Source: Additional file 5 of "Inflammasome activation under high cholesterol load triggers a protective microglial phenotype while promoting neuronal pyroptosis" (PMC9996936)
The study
The authors raise the cholesterol content of cultured microglia and neuron-like cells, expose them to bacterial products or amyloid-β (Aβ), and test how cholesterol affects the inflammasome pathway and cell fate.

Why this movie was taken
It is one of four related movies (mock-treated; Aβ alone; cholesterol plus Aβ; cholesterol plus the antioxidant glutathione ethyl ester, then Aβ). This one is cholesterol plus Aβ. Human SH-SY5Y neuroblastoma cells were transfected with mNeonGreen-tagged gasdermin D (green), a protein whose cleaved fragment can insert into the plasma membrane and form pores. Cells were loaded with a cholesterol:methyl-β-cyclodextrin complex for 1 h, then given Aβ (10 µM). Single panel, spinning disk confocal, 60x objective, live at 37 °C. The methods give one image every 20 min for 8 h, starting at stimulation; the caption says Aβ for 24 h. The file has 13 frames with no printed clock or scale bar, so the exact period covered is unsure.

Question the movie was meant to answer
Does the distribution of gasdermin D within cells change over time under this treatment, and what happens to the shape and survival of those cells?

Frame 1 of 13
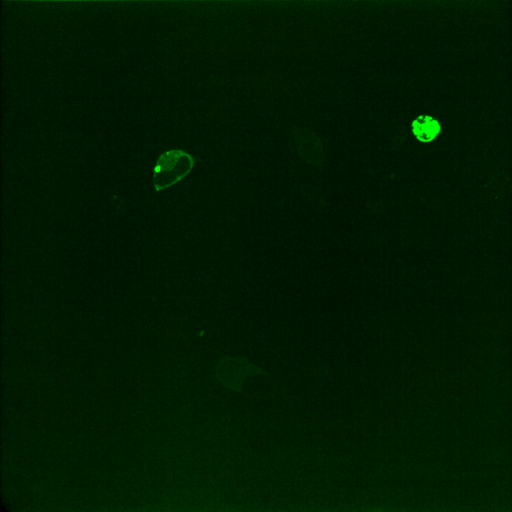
Gasdermin D normally sits in the cytosol as an inactive protein, its C-terminal half restraining the pore-forming N-terminal half. In other cells, inflammasome-activated caspases cut the linker, and the freed N-terminal fragment inserts into the plasma membrane and assembles into pores (PMC11427689). Ions and water then cross, and the cell may swell and lyse, or remove the pores and repair itself (PMC12501301). Here, neuron-like SH-SY5Y cells are loaded with cholesterol and then given Aβ, to ask whether gasdermin D moves to the membrane and whether the cells survive. The mNeonGreen tag reports location, not cleavage, and untransfected neighbours are invisible.

The few expressing cells start in very different states. Two weak expressers hold gasdermin D diffusely, as expected for the resting protein; the lower one, in the close-up, keeps a tapering, neurite-like extension. A stronger expresser holds the protein in a broad cap, a rim no brighter than the cap, one bright clump at its edge and a few small spots, all around a large region that excludes it. Companion-movie cells enclose dark oval nuclei in the same way, so this is probably a nucleus with thin cytoplasm around it, though a vacuole is possible. Another cell is compact, round, intensely bright and riddled with dark cavities, so it is probably stressed or dying. Because these differences exist at the outset, transfection, overexpression or cholesterol loading could explain them as well as early Aβ action.

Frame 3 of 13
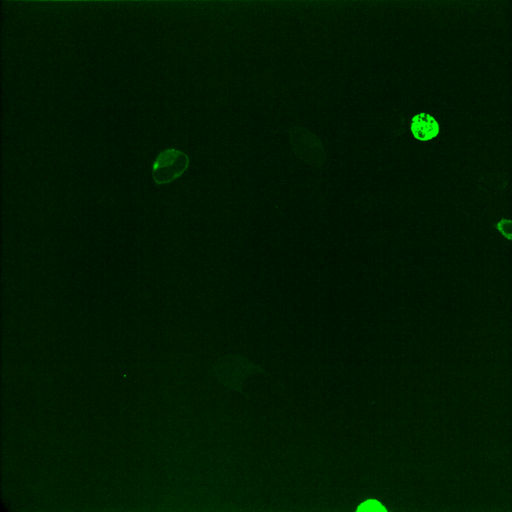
The cell with gasdermin D along its rim is rounding up: its pointed lower end retracts and its outline becomes a smaller, smoother oval. The protein still lines the edge and surrounds the large excluded region, but the clump shrinks and dims, and the rim weakens too. The clump may be dispersing, or protein may be leaking or being degraded; a small focus shift could also dim both. The rounding suggests weakening adhesion or cytoskeletal tension, and the cell has neither ballooned nor burst.

The compact bright cell stays intact, though its cavities rearrange into more numerous, smaller holes, so its interior is still changing or turning through the focal plane. Both weak expressers keep diffuse gasdermin D, so the treatment has not yet visibly relocated it there.

Two more expressers enter at the field's edges, one with a grainy shell around a dark centre, the other rounded and very bright. Their earlier states were unseen, so they do not show new activation.

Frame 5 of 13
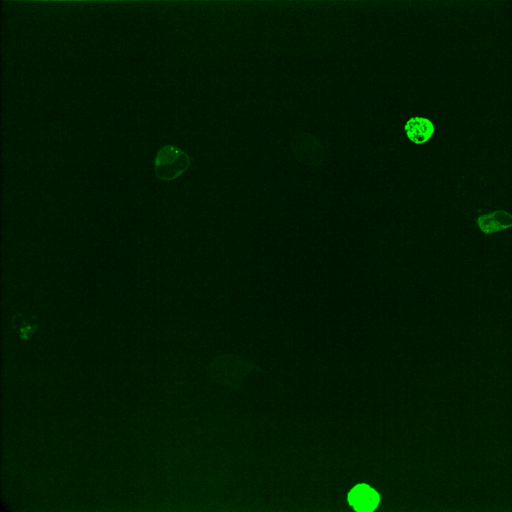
The rim-labelled cell finishes rounding up while its diffuse gasdermin D declines: cap and rim dim together, by roughly a third since the last view, so protein is not visibly moving from cytoplasm to membrane. The side clump fades at its place on the edge, while one, then two, small bright spots stand out beside the cap, where a smaller spot already lay at the start. The spots could be aggregates, vesicles or membrane patches where protein gathers; individual pores are far too small to resolve. Slow leakage, degradation, bleaching or a change of optical section could each dim the cell, but it holds its size and has not visibly burst.

The upper weak expresser also shortens from an elongated oval to a faint, rounder disc, suggesting loss of adhesion or spreading without visible membrane recruitment. The lower one keeps its shape and process, so responses remain uneven.

The compact cell stays bright despite its shifting cavities, arguing against wholesale leakage. The cell at the right edge brings more of its body into view, with grainy gasdermin D around excluded spaces. A faint, clumpy cell or cell remnant has appeared inside the opposite edge and then shifts toward that edge, so it probably came into focus from above and is loosely attached.

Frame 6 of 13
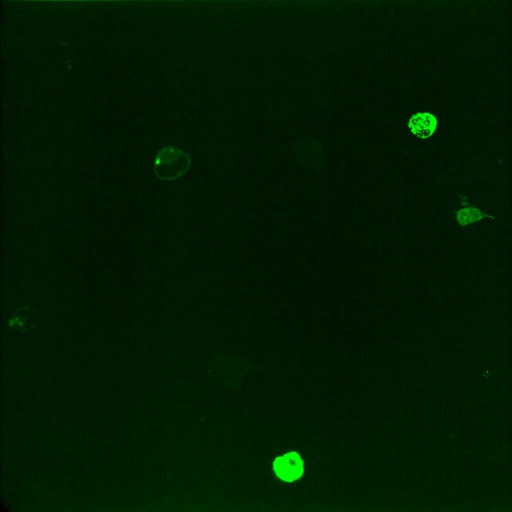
The rim-labelled cell's side clump of gasdermin D returns at its old place on the cell edge, so its fading in the last view was temporary. The clump probably tilted or moved through the optical section, although disassembly and regrowth at the same site cannot be excluded. The paired spots have been reduced to one faint dot on the cap. The thin rim and cell size persist, so there is still no sign of ballooning or lysis.

The cell from the right edge is now wholly in view as a compact, grainy body with a thin trailing process and small labelled fragments beside it. Its large excluded space is no longer visible, perhaps through shape change or a different optical section. Retraction and shedding are plausible, but so is migration.

The very bright round cell, if it is the same one, has moved more than two diameters and now looks lobed with a cavity. It is probably poorly attached and drifting, yet retains its protein. The faint clumpy cell edges farther out of the field. Both weak expressers stay diffuse, though the upper one keeps contracting.

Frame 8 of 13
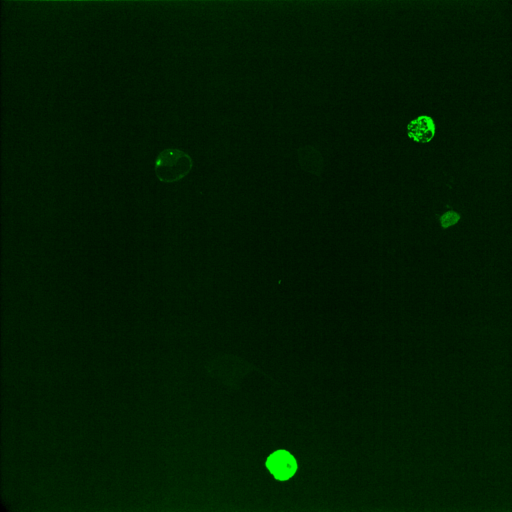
Gasdermin D in the rim-labelled cell stands out more in discrete foci as its diffuse pool slowly dims. The spot on the cap sharpens, the side clump persists at the same site, and small thickenings appear along the lower rim. This could be clustering at the membrane or aggregation in vesicles beneath it; location alone cannot show cleaved, pore-forming protein. In pyroptotic THP-1 cells, mNeonGreen-tagged gasdermin D mostly collected in internal structures rather than at the plasma membrane (PMC11427689). The cell keeps its size and thin rim, so it has not visibly lysed.

The cell that came from the right edge has lost its long trailing process and its visible area has fallen by about 40%, leaving a compact body with only a faint stub and a fragment beside it. Contraction is likely, although a change of optical section could contribute. The very bright cell smooths from lobed to round, its cavity shrinks, and it now moves little.

The compact cell's cavities reorganise, with protein heaped on one side, and its mean signal falls by about a quarter, the first clear sign that it is losing protein or brightness. The lower weak expresser stays diffuse and keeps its fine process, suggesting it remains attached; the upper one is smaller again. The faint clumpy cell, which had been shifting toward the field's edge, has gone, probably adrift.

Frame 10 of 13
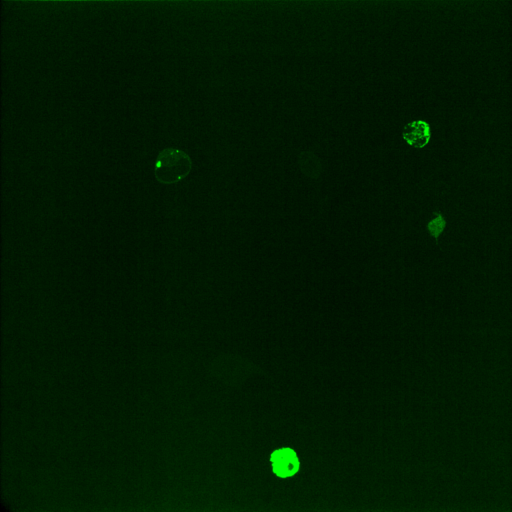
Gasdermin D in the rim-labelled cell keeps a growing share in foci while rim and cap dim together. The side clump grows denser, the cap spot gives way to two small dots, and a thickening on the lower rim sharpens into a bright dot. Foci could be sliding along the edge, or dissolving and re-forming. They now hold about two-fifths of the cell's remaining signal, mainly because the diffuse pool is shrinking. Clustering, aggregation and vesicle capture all remain possible, and the unchanged size argues against lysis.

The compact cell loses continuity inside: its protein network breaks into thinner strands and grains, denser along one side, within a nearly unchanged outline. Its mean signal drops by another third, which suits partial protein loss with vacuolation; rotation, focus or bleaching could contribute.

The cell from the right edge keeps moving and now has fine processes at opposite ends, while its body stays small, so it is contracted but probably still attached. The brightest cell's cavity reopens and its outline becomes scalloped, perhaps mild blebbing. Both weak expressers remain diffuse. The upper one has shrunk to about half its starting area, a contraction or retreat from the optical section without membrane recruitment, and the lower one's process fades.

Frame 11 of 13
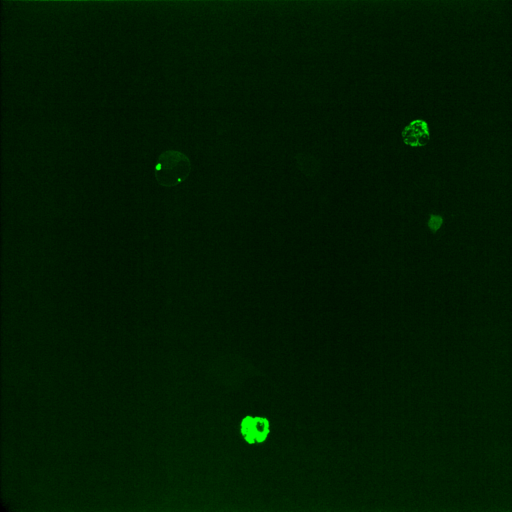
Gasdermin D foci in the rim-labelled cell now reduce to two. The side clump and lower-rim dot stay in nearly the same places, while the small cap dots vanish and the rim and cap dim further. The two foci hold about two-fifths of the remaining signal, so most of it is still diffuse. The persistent pair suggests anchored aggregates or captured protein at or beneath the membrane, while the cap dots were short-lived or left the optical section. The cell stays round and similar in size, so it has still not visibly burst.

The brightest cell shifts by more than its own diameter, so its earlier pause did not mean firm attachment. Its cavity widens and its edge becomes notched, consistent with vacuolation and blebbing, or with rolling; its intense signal argues against wholesale protein loss.

The compact cell shows a more connected network around rounded cavities, so part of the fragmentation last time was rearrangement or rotation. It does not regain the brightness it has lost, however, so its long decline has paused rather than reversed. The migrating cell's processes disappear and its visible body shrinks by about a third, through contraction or focus. Both weak expressers remain diffuse, without visible membrane recruitment.

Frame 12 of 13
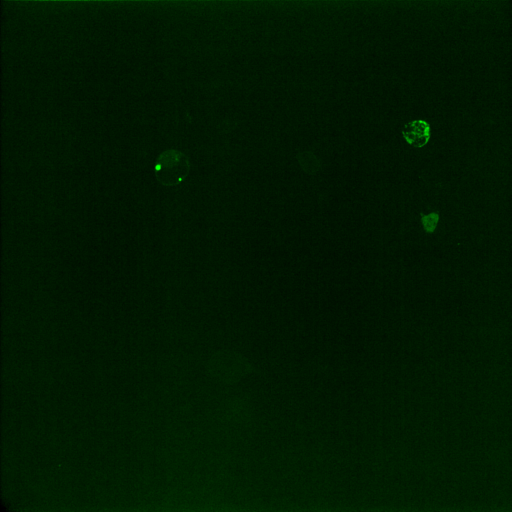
The brightest gasdermin D-expressing cell is lost within one interval, leaving no bright body or fragments and only a very faint, broad haze. The haze lies most of a cell diameter beyond the cell's former place, in the direction it was already drifting, which favours a detached cell floating out of the optical section. Lysis with rapid escape of soluble protein is less likely but possible. The notched, cavity-bearing shape just before suits a damaged cell, but rupture itself was not captured, and a gasdermin D-driven death cannot be assigned.

The rim-labelled cell keeps its two edge foci almost unmoved, supporting anchored aggregates or captured protein, while small, dim grains reappear in the cap. Its thin, further dimmed rim and its size persist, so it still has not visibly burst.

The compact cell's network becomes finer within the same outline and loses about another quarter of its mean signal, so its decline has resumed. The migrating cell shifts again and regains a short process, suggesting it remains attached and active. Both weak expressers stay diffuse, though the upper is small and the lower has little visible process left, so responses remain strikingly uneven under the same treatment.

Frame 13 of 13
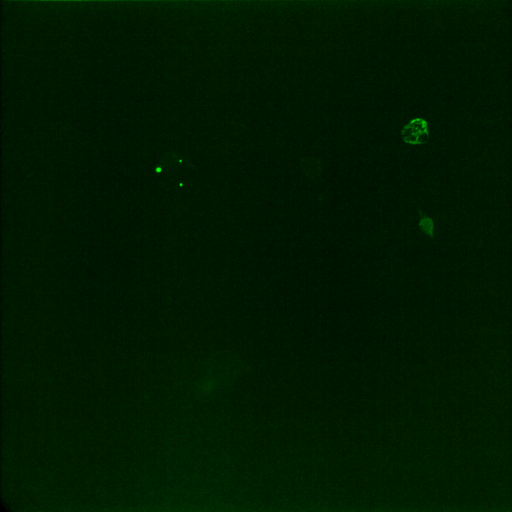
The rim-labelled cell now loses over four-fifths of its remaining rim and cap gasdermin D within one interval, the abrupt end of a long decline. Three sharp foci are left: the two persistent ones and a new dot near the cap, where dim grains lay before. Because the foci stay bright and crisp, a focus shift alone is unlikely. Probably the membrane finally failed and soluble protein escaped while aggregated or captured protein stayed behind. In pyroptotic THP-1 cells, tagged gasdermin D likewise falls overall while collecting at internal sites (PMC11427689). Degradation could also empty the cell; condensation is unlikely to explain the loss, because the old foci do not brighten. A faint cap ghost and the nearly unmoved foci suggest that some remnant still holds them; no ballooning preceded the loss, and no dye reports permeability.

The compact cell is angular again, with large cavities between thin strands, and its mean signal is down to about a third of its starting value, so it survives as a body but not with its protein intact. The migrating cell extends a longer process yet is small and dimmer, so its health is uncertain. Both weak expressers remain diffuse; the upper has shrunk to about a third of its starting area. The haze left after the brightest cell vanished has moved on in the same direction and brightened slightly, favouring a floating cell over lysis. Redistribution and probable death therefore affect only some expressers, and this movie alone cannot attribute them to cholesterol plus Aβ.

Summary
Gasdermin D normally rests in the cytosol. In other cells, caspase cleavage frees its N-terminal fragment to form plasma-membrane pores, which the cell may repair or die from. Here the expressing SH-SY5Y cells behave very differently from one another. One cell starts with gasdermin D in a cap, a rim, an edge clump and small spots, and rounds up by frames 3-5. Its cap and rim then dim together, by about 70% from frame 1 to 12, while the clump keeps its place (fading briefly at frames 4-5) and smaller foci come and go. Between frames 12 and 13 it loses over 80% of the remaining diffuse signal, leaving three foci. A compact bright cell becomes a vacuolated network with about a third of its starting signal. A cell entering from the edge contracts sharply by frame 7, then keeps moving and re-forming processes while dimming. The brightest cell drifts and vanishes between frames 11 and 12, more probably by floating away than by lysis. Weak expressers stay diffuse, but the upper one shrinks to about a third of its area and the lower one dims by nearly half. Frame 13 falls at about 4 h if frames are 20 min apart, 8 h if they span the stated imaging period, or 24 h if they span the caption's.

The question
Partly. The share of gasdermin D in foci rises in one cell, from about a quarter to four-fifths (frames 1, 5, 8, 11, 13), mostly because diffuse protein is lost rather than because foci gain it; that cell rounds up and probably dies or leaks at the end. The rim was present at frame 1, never brightened relative to the cap, and may be thin cytoplasm around a nucleus, so new membrane insertion is not shown. Weak expressers show no visible membrane recruitment. No cell is seen ballooning or bursting, and no dye reports permeability. In the mock, Aβ-only and glutathione-ester movies most expressers are spread and motile to the end, with gasdermin D around dark nuclei. That fits a harmful effect of the combined treatment, but cells here are already rounded at frame 1, compact speckled bodies occur even in the mock movie, and one field per condition cannot replace counts.

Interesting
First, foci outlast the diffuse protein in frame 13, and the main clump stays at one site from frame 1. Gasdermin D may be aggregated or trapped in vesicles while soluble protein escapes or is degraded. In pyroptotic THP-1 cells tagged gasdermin D also leaves little signal at the plasma membrane and collects at internal sites (PMC11427689). I am confident the foci persist, but unsure what they are. Photobleaching recovery, lysosome and membrane markers, a permeability dye and a cleavage-resistant mutant would help.

Second, foci form or persist clearly in only one moderately strong expresser, while the weak cells stay diffuse as one shrinks and the other dims. Cell decline and gasdermin D relocation may therefore be separate. Expression alone is a poor explanation for death, because very bright cells stay spread in the companion movies, but faint foci in weak cells could be missed. Plotting outcome against starting brightness, with mNeonGreen alone and endogenous gasdermin D staining, would test this.

Third, the compact cell survives as a body while its cavities enlarge and its signal falls. This could be vacuolation from cholesterol-disturbed endolysosomes, slow leakage, or a dying cell. Bleaching may add to the dimming, though a still object in the glutathione-ester movie loses less than 10%. I am moderately sure of the cavities, and not of the cause. Filipin, LAMP1 and a viability dye, with z-stacks in cells given cholesterol without Aβ, would test it.

